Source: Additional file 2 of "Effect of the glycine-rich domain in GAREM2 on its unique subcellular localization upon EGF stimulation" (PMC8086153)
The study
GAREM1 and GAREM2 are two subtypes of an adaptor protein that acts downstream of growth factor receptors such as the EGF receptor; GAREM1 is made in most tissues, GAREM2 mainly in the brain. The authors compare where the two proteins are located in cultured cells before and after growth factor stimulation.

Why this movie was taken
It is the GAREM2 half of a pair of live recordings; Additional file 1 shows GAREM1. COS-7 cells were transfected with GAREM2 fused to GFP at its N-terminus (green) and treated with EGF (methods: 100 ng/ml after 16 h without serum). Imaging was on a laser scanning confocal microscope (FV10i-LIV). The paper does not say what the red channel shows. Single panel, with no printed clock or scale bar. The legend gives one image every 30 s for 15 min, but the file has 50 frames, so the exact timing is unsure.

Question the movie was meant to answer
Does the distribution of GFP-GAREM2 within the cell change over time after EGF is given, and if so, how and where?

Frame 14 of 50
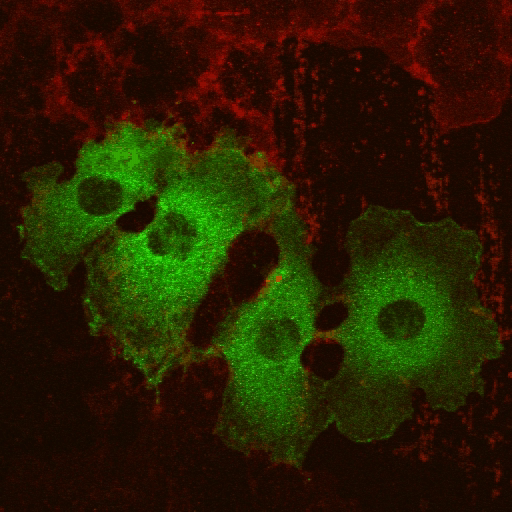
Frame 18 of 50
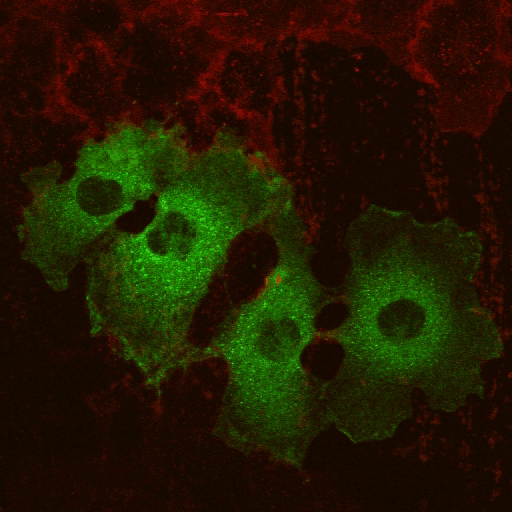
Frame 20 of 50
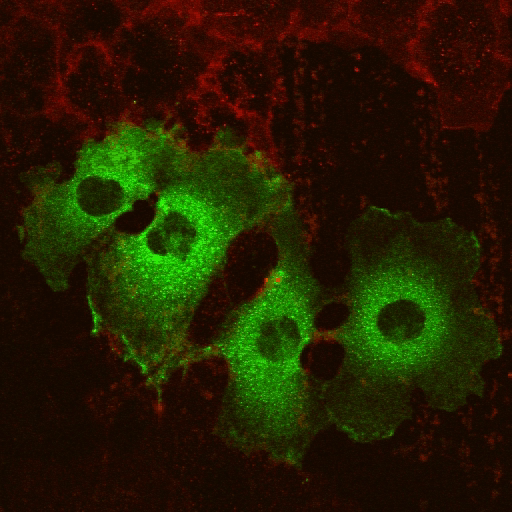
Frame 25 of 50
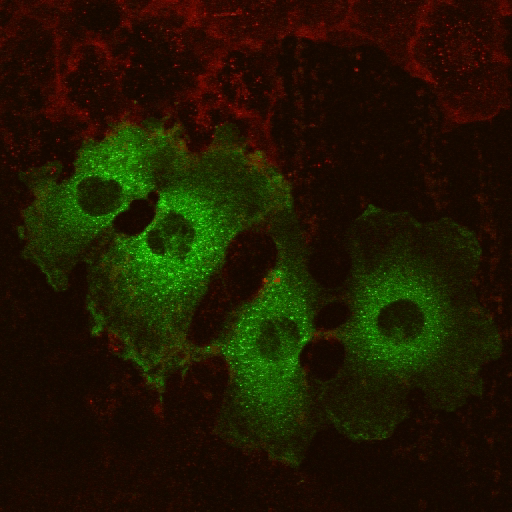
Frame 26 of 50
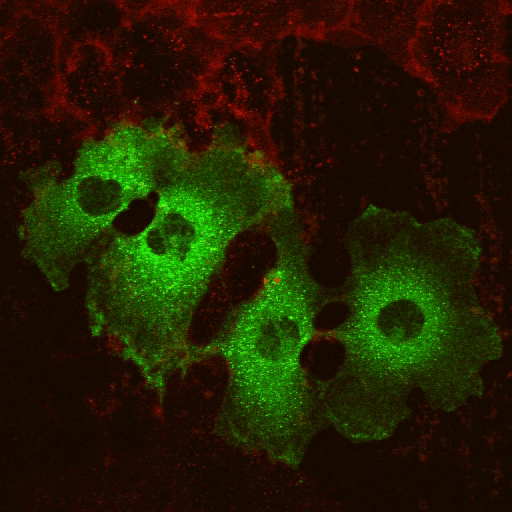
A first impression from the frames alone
GAREM2 grains and second-signal puncta appear over the same period but in different cells. Seen: second-signal puncta emerge in untransfected cells from about frame 14 and become bright by frames 25-33. GAREM2 turns from haze to grains over the same frames. Inference: if the second probe is labelled EGF or another uptake marker, its puncta would give an internal clock for receptor endocytosis, and GAREM2 would be clustering on that clock. A probe already present at frame 1 would also mean stimulation began at or before the start. A shared slow focus drift could sharpen both signals, and the probe is unidentified.

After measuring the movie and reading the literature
Protein grains and red spots only loosely coincide
In one movie, grains of the adaptor GAREM2 form in four cells over the same broad period as red, uptake-like spots appear in untransfected cells, but only one of six untransfected areas starts in step with the grains, so the shared timing does not show that grains form on uptake vesicles.

When EGF activates its receptor, the receptor is carried into the cell on vesicles within minutes. The first reader proposed that red puncta in untransfected cells could act as a clock for this uptake, and that GAREM2 grains form on that clock.

The test that matters most came out against a tight clock. Grains begin at frames 10-15 in 4 of 4 expressing regions, but a stable matching red onset was found in only 1 of 6 untransfected areas, the corner cell at frames 11-12. Two others start at 14-21, the bottom area mostly at 23-34, and two have no stable onset. The strong correlation of the red and green curves (0.91-0.98) is a shared upward trend; their frame-to-frame changes are not positively linked. So both appear over the same broad period, as the reader saw, but not in step across the field.

Both signals are real. In the corner cell red lies over the surface and edge, breaks into puncta around the nucleus, then gathers centrally. GAREM2 texture rises two- to fourfold with mean green nearly flat. Glass debris does not sharpen after frame 9, which argues against focus drift, though a noisy edge measure leaves some focus change possible. The GAREM1 movie shows red puncta without comparable grains, so red does not need grains.

'In different cells' is partly true. The file stores colour coarsely, so I added the corner cell's red pattern to expressing cells. It was recovered in 7 of 7 patches. The right and middle cells have very few bright red spots of their own, the left side somewhat more, and the centre cell 15-23 per patch. A GAREM1 cell is as poor in red as the right cell, so the shortage is not tied to grains.

The likeliest reading is two parallel responses to EGF, with red probably a labelled ligand. The probe's identity, the moment of stimulation and any physical or causal link are untested: the paper names no probe, and there is no live unstimulated or inhibitor control.

The source paper already reports the grains and their partial overlap with internalised EGFR in fixed cells, but plots no kinetics and shows only green in Fig. 1c. Adaptor and ligand have been followed in one cell for Eps15, and Shoc2 gathers on vesicles mostly without EGFR. What remains new is small: a rough grain onset beside red spots in one movie.

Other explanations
1. Grains are GAREM2 on receptor-bearing endosomes, about 0.25. For: paper reports partial overlap with internalised EGFR at 30 min and EGF-dependent co-precipitation; the centre cell keeps 15-23 red peaks per patch, some above noise at frame 26. Against: few red spots in right and middle cells; Fig. 3d grains and EGFR mostly apart by eye. 
2. Focus change sharpened both, about 0.1 as main cause. For: early debris sharpening and narrowing hole edge. Against: debris does not sharpen after frame 9; red gathers centrally; red appears without grains in GAREM1. 
3. Red is hidden in green cells by codec or display, about 0.1 for bright spots. Against: 36-46 spots recovered after transplant in 7 of 7 patches. Dim spots remain possible. 
4. Red is a fluid or membrane dye unrelated to EGFR, about 0.25. Not excluded. 
5. Light or time in the chamber causes grains, about 0.05. No unstimulated live control; EGF(-) fixed cell shown is smooth.

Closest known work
Nearest: PMC8086153 (source, opened). Same: EGF-dependent GAREM2 grains, partial EGFR overlap in fixed cells. Left as new: only a rough timing of grains (frames 10-15) beside red spots in one movie. 
PMC5740074 (passages opened): EGF-Alexa-647 and Eps15-GFP/Hrs followed live in the same cell; differs in showing overlap directly, on endosomes already bearing the adaptor. 
PMC7889693 (passages opened): live labelled EGF with APPL1-EGFP, perinuclear within ten minutes; different adaptor. 
PMC3351432 (passages opened): Shoc2 moves from cytosol to vesicles by 12 min of EGF in COS-1, most without EGFR. 
PMC4181756 (passages opened): Eps15 recruited to ubiquitin-rich endosomes. 
PMC9181613 (search entry only, not opened): EGFR tail-Grb2 condensates in vitro.

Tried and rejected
My first claim that red and green start within two frames was taken from the corner cell alone; repeated on six untransfected areas, it holds stably in one. My claim that expressing cells lack red was widened too far: the centre cell does not fit. Red-channel spread was swamped by membrane and fading debris. Nuclear-edge sharpness failed as a focus test. Dark-wedge counts rose 9 to 61 only because green cells were included; masked, no onset. Red-green texture correlation in green cells (up to 0.62) was not used because of bleed-through and colour subsampling. Positive-minus-negative peak counts failed in the crowded corner cell.

